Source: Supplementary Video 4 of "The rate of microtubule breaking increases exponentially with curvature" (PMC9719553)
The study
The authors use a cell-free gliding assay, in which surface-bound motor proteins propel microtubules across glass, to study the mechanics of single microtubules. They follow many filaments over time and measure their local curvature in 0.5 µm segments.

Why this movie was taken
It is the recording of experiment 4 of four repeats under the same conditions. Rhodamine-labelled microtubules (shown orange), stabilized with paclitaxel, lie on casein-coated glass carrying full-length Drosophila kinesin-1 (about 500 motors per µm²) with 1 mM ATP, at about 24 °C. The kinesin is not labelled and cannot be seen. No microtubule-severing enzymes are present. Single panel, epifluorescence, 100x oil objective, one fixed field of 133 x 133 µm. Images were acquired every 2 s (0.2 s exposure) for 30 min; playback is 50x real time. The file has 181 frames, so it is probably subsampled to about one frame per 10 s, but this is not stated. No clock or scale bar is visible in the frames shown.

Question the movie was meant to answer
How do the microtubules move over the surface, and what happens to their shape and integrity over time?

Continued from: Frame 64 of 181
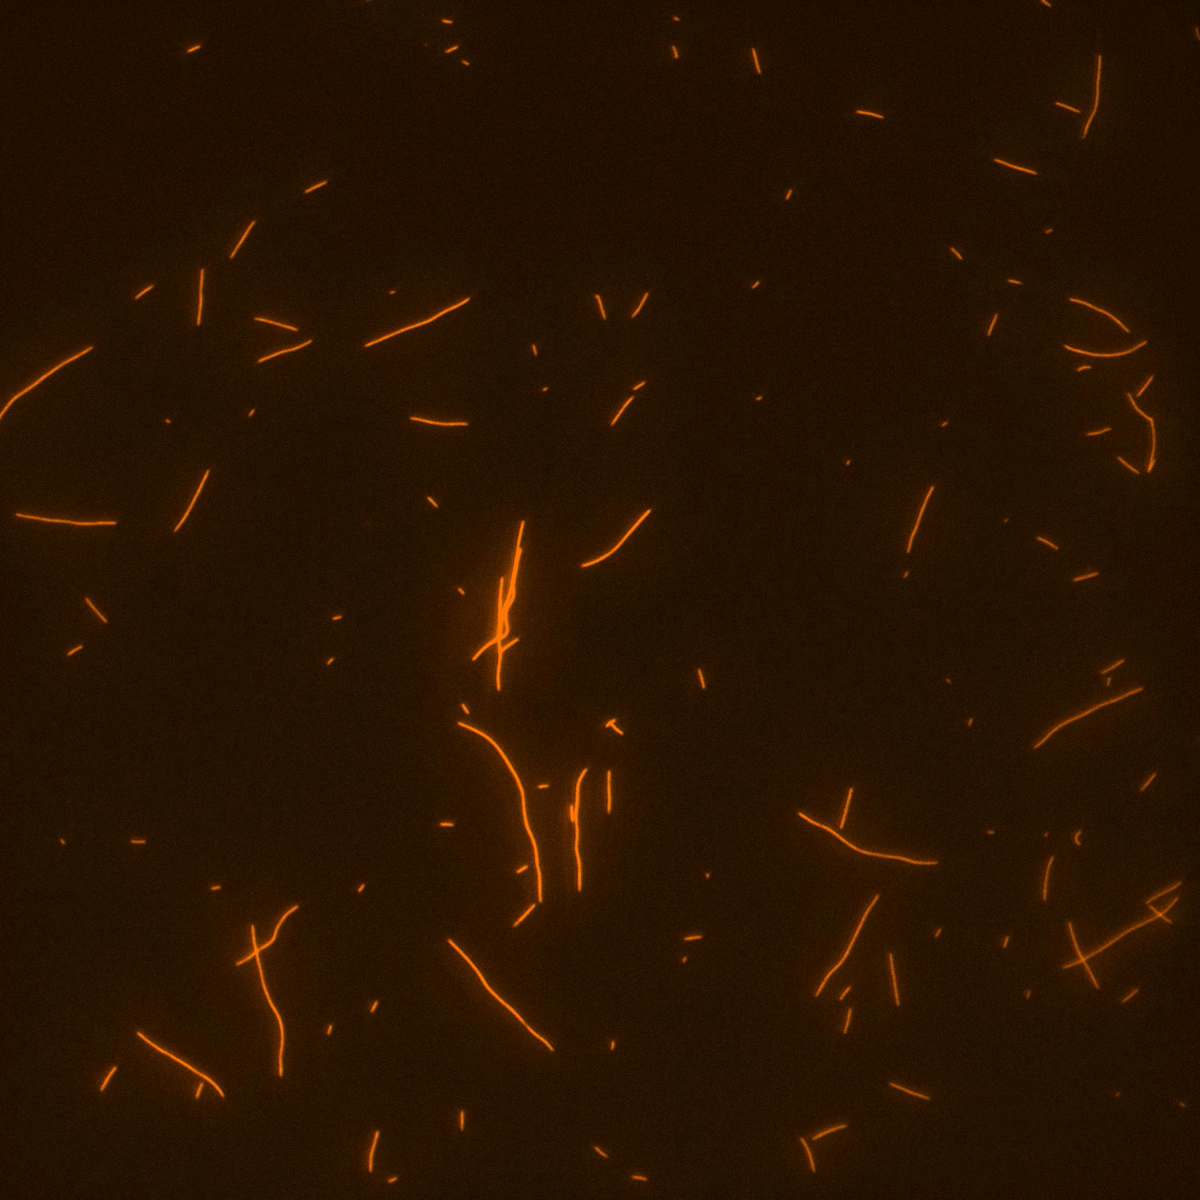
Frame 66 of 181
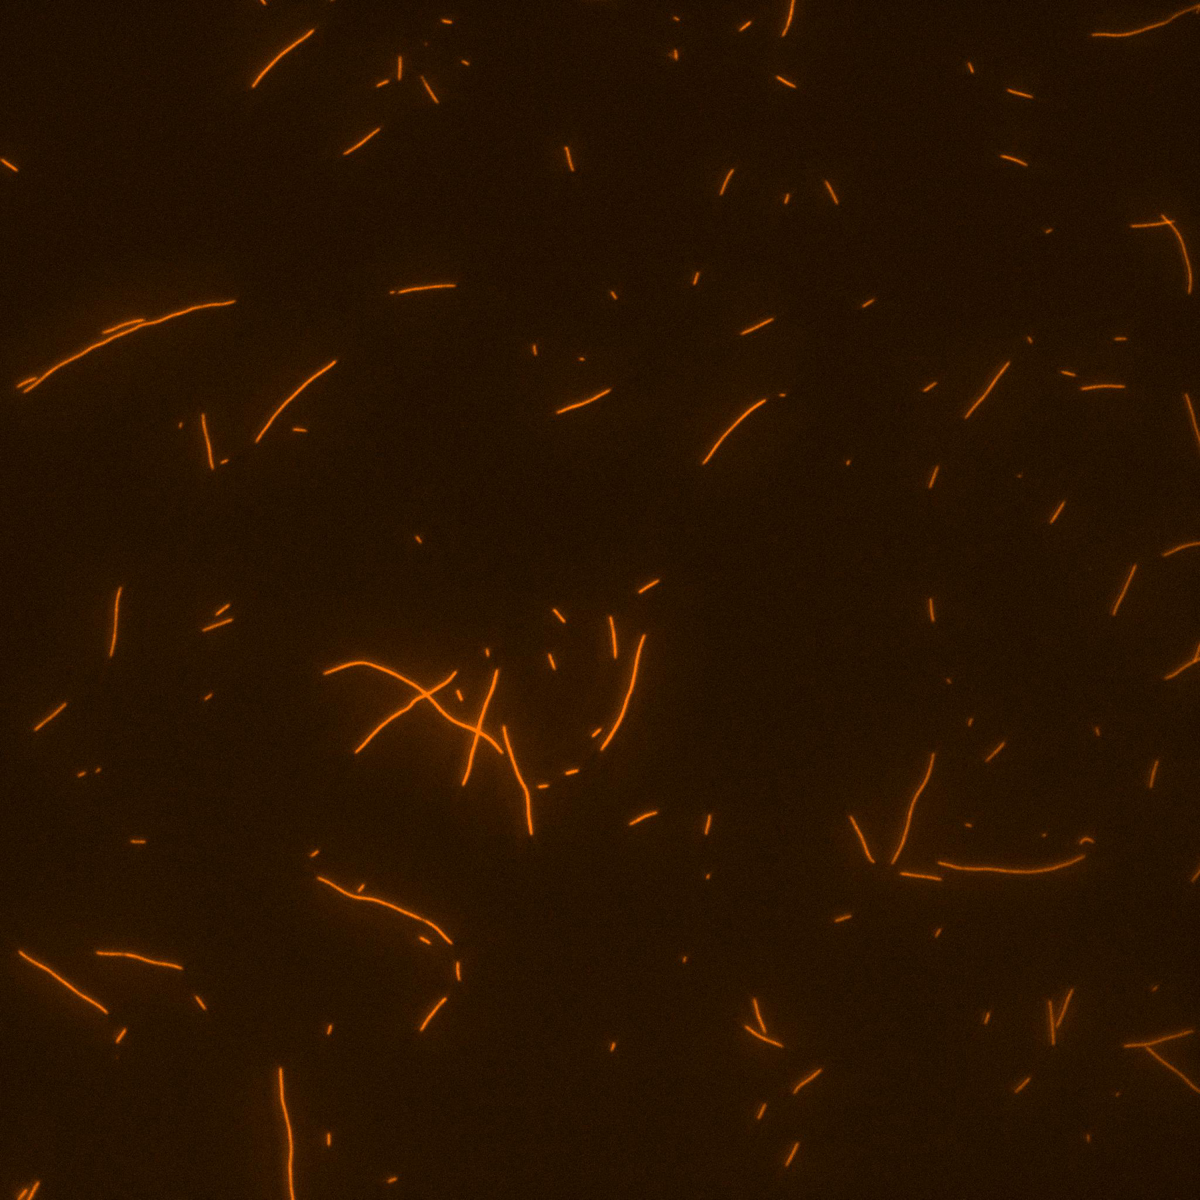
The bundle-like group separates into three microtubules, so its members were sharing a route rather than being crosslinked. Their tips had already diverged, and each body follows its own tip onto a different downward heading. All three are whole, about 12–14 µm long, and the two easiest to track move at roughly 0.8 µm/s. Shared motors evidently do not hold neighbours together; each kinesin probably pulls on whichever filament it has bound.

The 23 µm microtubule meets this group head-on, crosses two of its members, and curves its front leftward without losing length. The lower-left crossing also resolves into two intact filaments.

One arrangement mimics breakage: below the centre, two short pieces now line up behind the tail of a 17 µm filament. Both trace back to separate microtubules approaching from below, and the long one keeps its length. A filament of about 26 µm has fully entered from the left, direct evidence that long microtubules are replenished across the field edge. No severing can be identified.

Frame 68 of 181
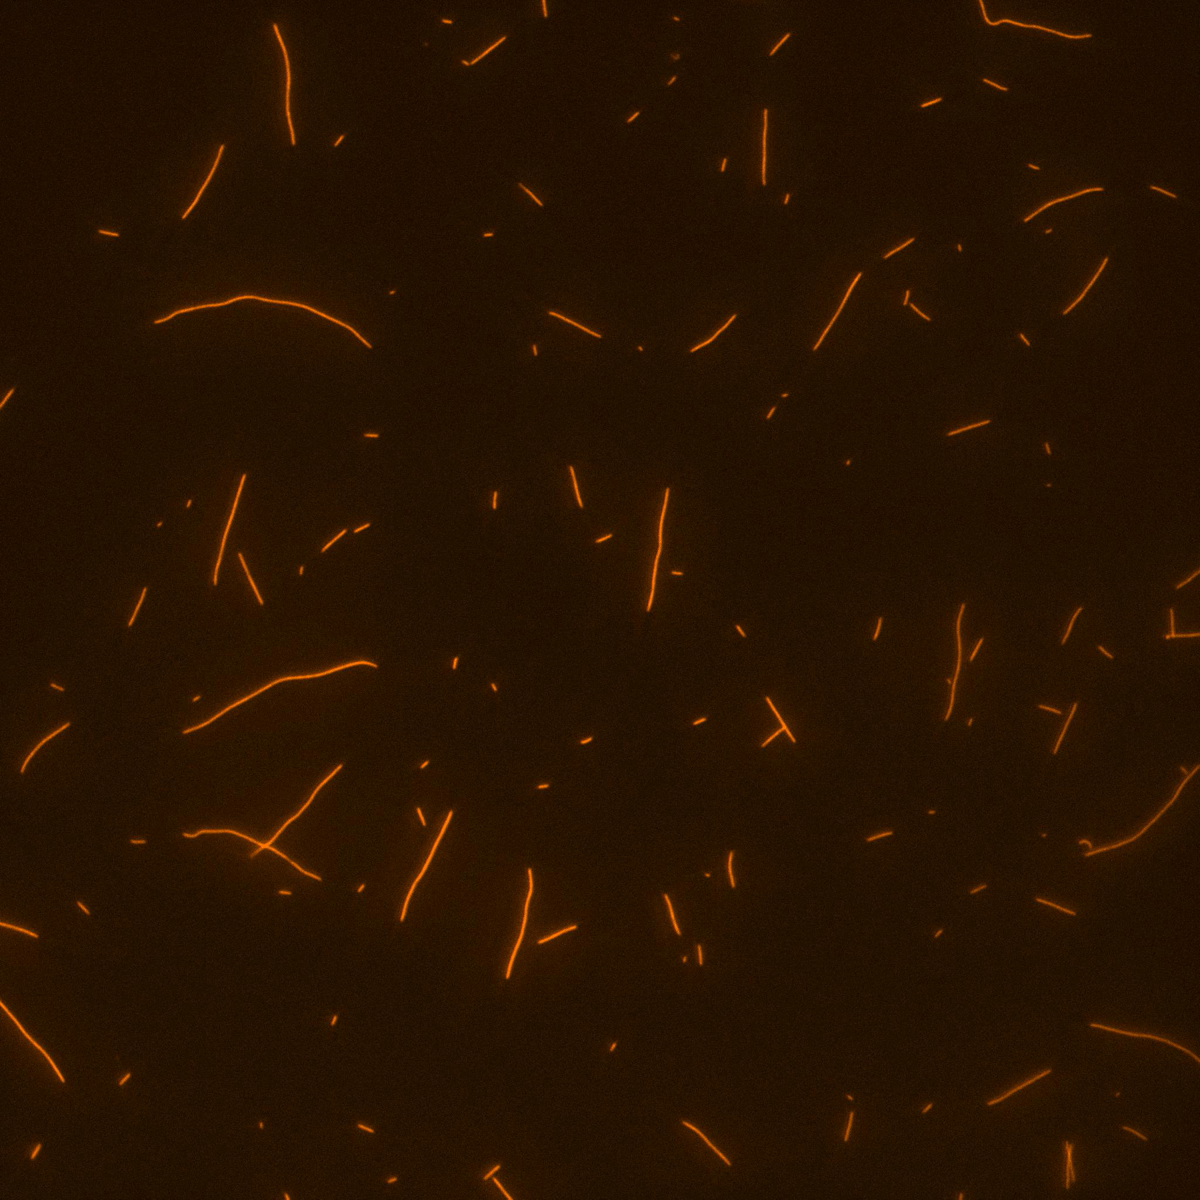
The kinesin carpet holds each bend in place while the microtubule runs through it, so successive lattice segments are bent and then straightened. The crest of the roughly 23 µm filament stays at one spot for 20 s, first near its front and finally at its tail, as it glides left at about 0.8 µm/s without losing length. The 25–26 µm filament at the left likewise slides through a fixed crest. Bound motors probably confine each body to the path chosen by its tip, spreading bending strain along the lattice.

At the upper right edge, a roughly 15 µm filament kinks its front almost at right angles within 1–2 µm. Its tail advances on schedule, so it appears continuous, but its tip leaves the field.

The former bundle members fan apart, all intact. The two short pieces that mimicked breakage also take separate paths, confirming chance alignment. A tiny filament hooks tightly near the centre, but its fate is unclear. No severing can be identified.

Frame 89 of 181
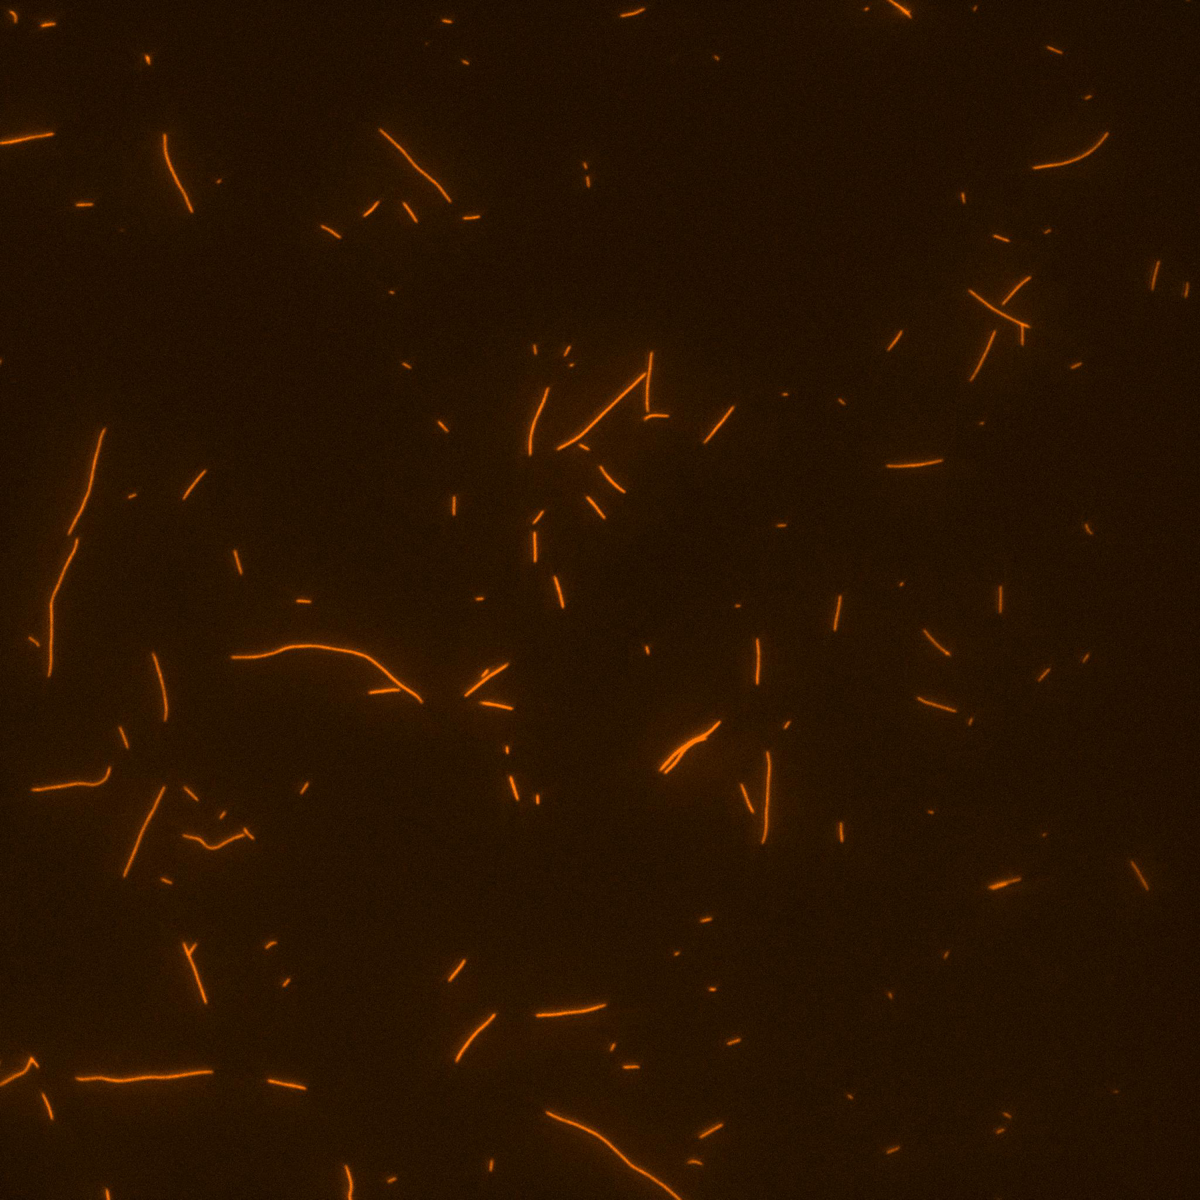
Kinesins have carried almost the whole earlier population away: over about 210 s at 0.8 µm/s, a filament covers more than a field width. Early in this interval one microtubule of about 25.5 µm, gliding down left of centre, caught its front, which curled into a hook. Its rear kept coming and folded the lattice into a hairpin; within about 40 s it pulled straight and glided off toward the lower left, still about 26 µm. Even a long lattice thus survives a snag.

The two longest filaments now seen match earlier positions. One of about 18 µm crosses the left half toward the lower edge, covering roughly 85 µm in 100 s while gently flexing, with no clear loss of length. Another, about 23 µm, probably glided up from the lower centre and bent leftward whole.

At the left, two filaments lie nearly end to end like a fresh break, but their lengths (about 12 and 15 µm) and spacing fit two separate microtubules that arrived from above, so chance alignment again explains the pattern. A short filament nearby is buckled into a shallow W and another has an upturned end, perhaps from uneven motor pushing. Long filaments look scarcer, but with this turnover that alone cannot demonstrate severing. Several specks remain fixed throughout.

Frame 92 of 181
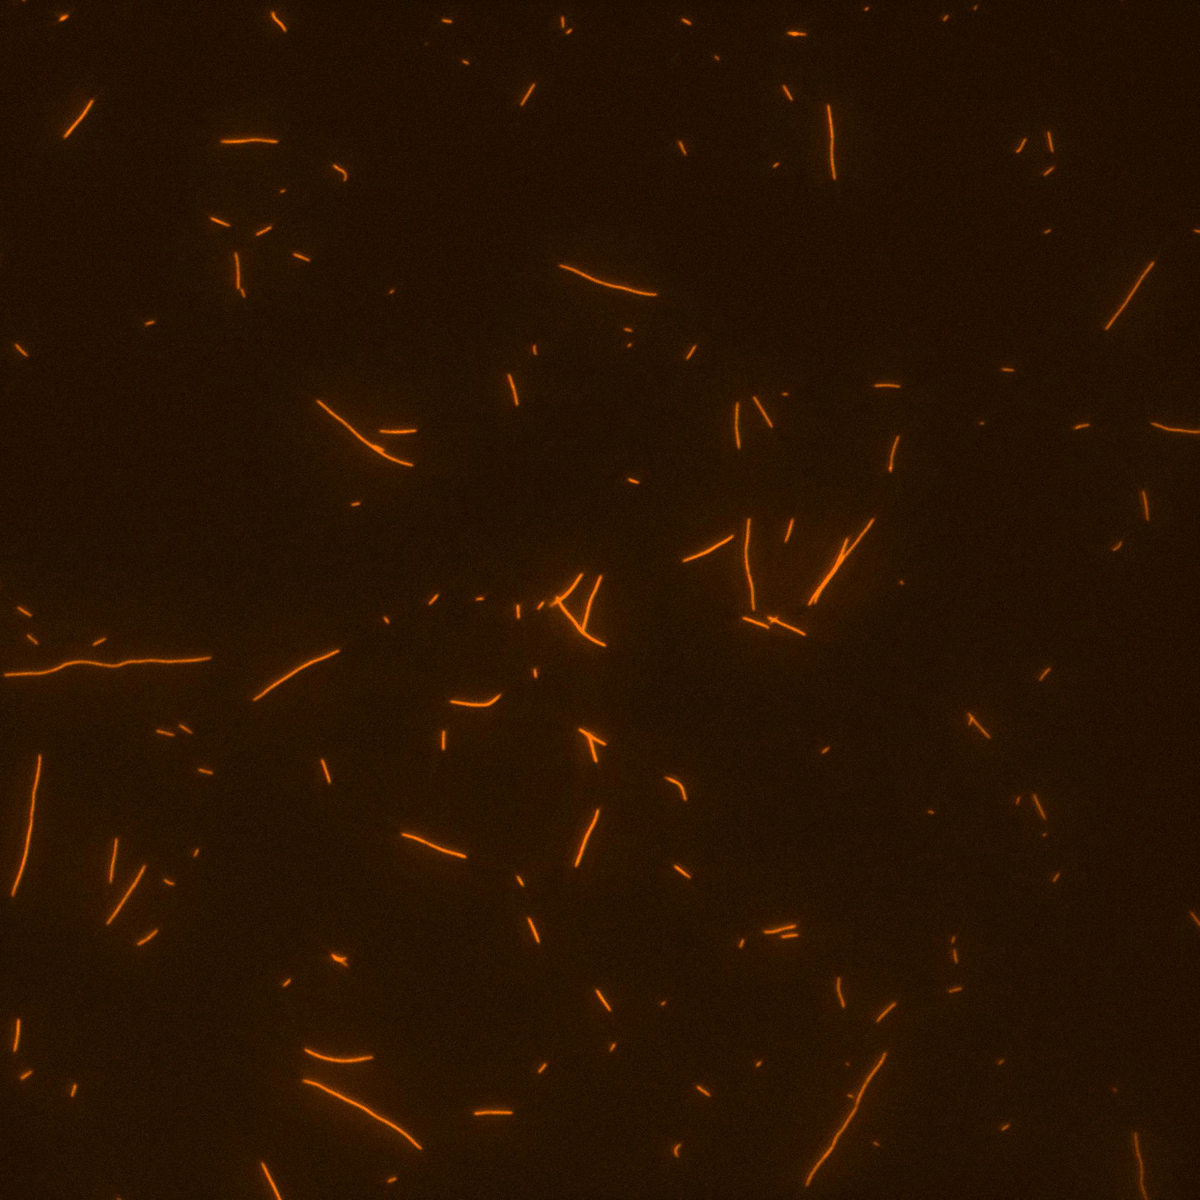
Kinesin-driven buckling is proving elastic in filaments that can be followed. The microtubule that was folded into a shallow W at the left straightened within about 10 s and has glided away rightward at about 0.85 µm/s, still roughly 7.5 µm long. A filament of about 6 µm left of centre stalled and curled into a loop only about 2 µm across. It then unwound through a hooked, wavy form and is now nearly straight with one upturned end, at about its original length. It hardly advanced while its neighbours covered some 8 µm per 10 s, so its tip was probably pinned while motors behind kept pushing. Two 3 µm pieces beside it track back as separate passing microtubules, not fragments.

The 23 µm filament has glided left whole. The two microtubules that looked like a fresh break diverged, and one left the field, supporting chance alignment. The triangle near the centre is likewise three overlapping filaments. No severing can be identified.

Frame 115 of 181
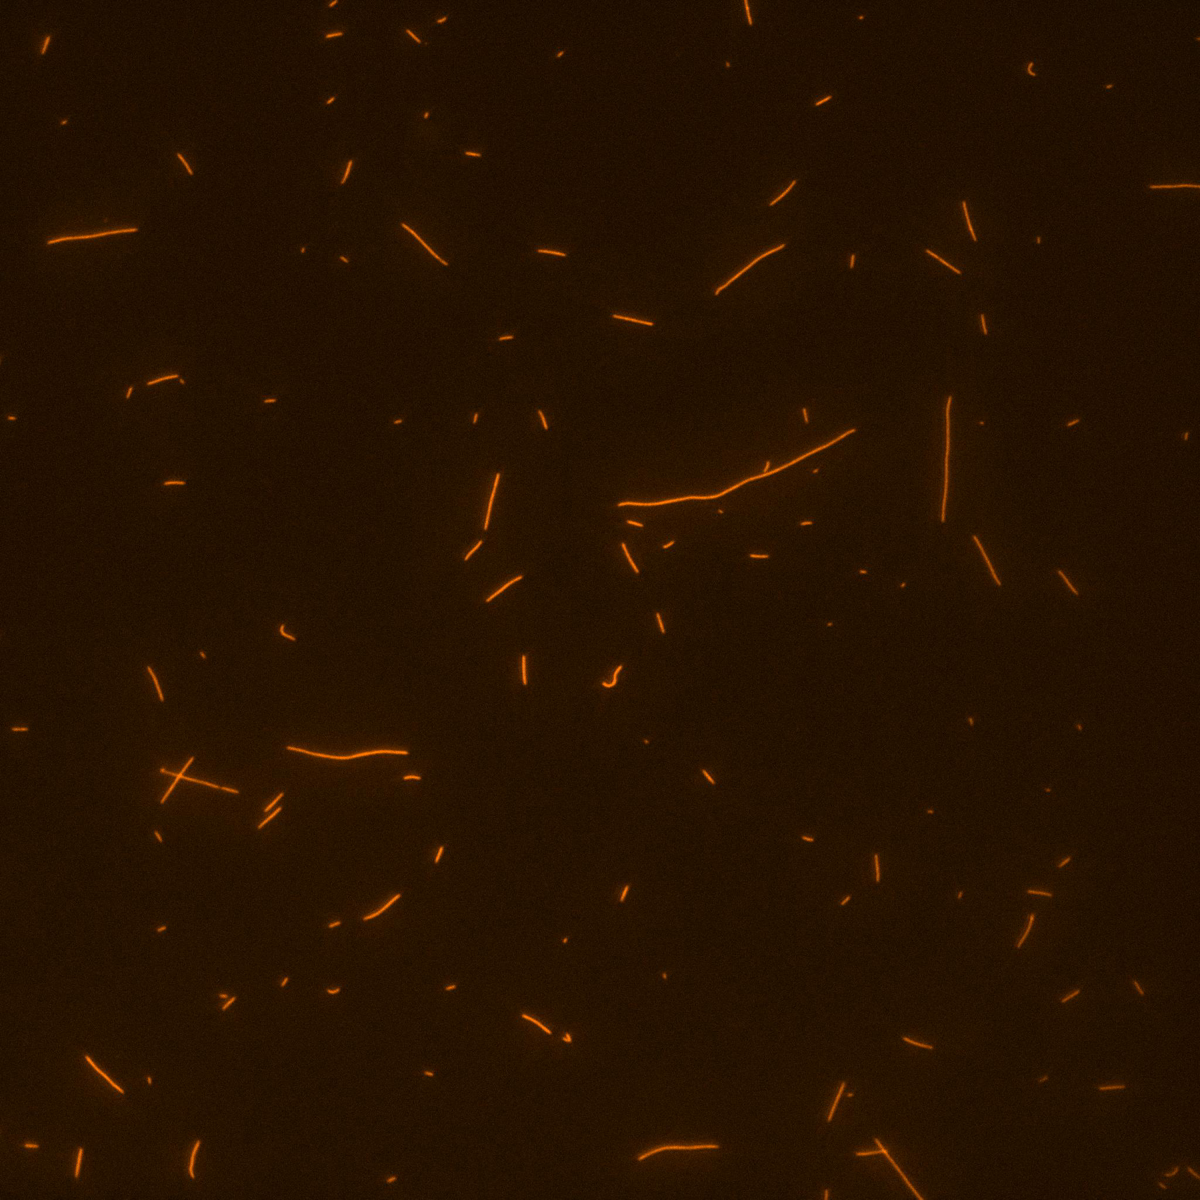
Kinesins keep long lattices whole across almost the entire field, while short filaments undergo the most extreme bending. A microtubule of about 29 µm entered from below, swept leftward through a broad arc and kept its length at 0.8 µm/s. Another, about 24 µm, straightened from a wavy shape and was carried roughly 60 µm in 70 s. The long filament now right of centre traces back 40 s to one of the same length near the right side.

The 6 µm filament that had just uncurled kinked again and within about 30 s wound into a spiral only about 3 µm across. It stayed coiled in one place for about 110 s, even while the 29 µm microtubule ran past or across it, so its end was probably pinned while motors pushed the rest around. It then opened into a hook and glided away leftward at about 0.8 µm/s, still 5.5–6 µm long. Its lattice therefore survived nearly two minutes of tight curvature without a visible loss.

Many filaments in the current field are under 5 µm. Breakage could contribute, but turnover leaves the source of most of them unresolved; no severing can be identified in this interval.

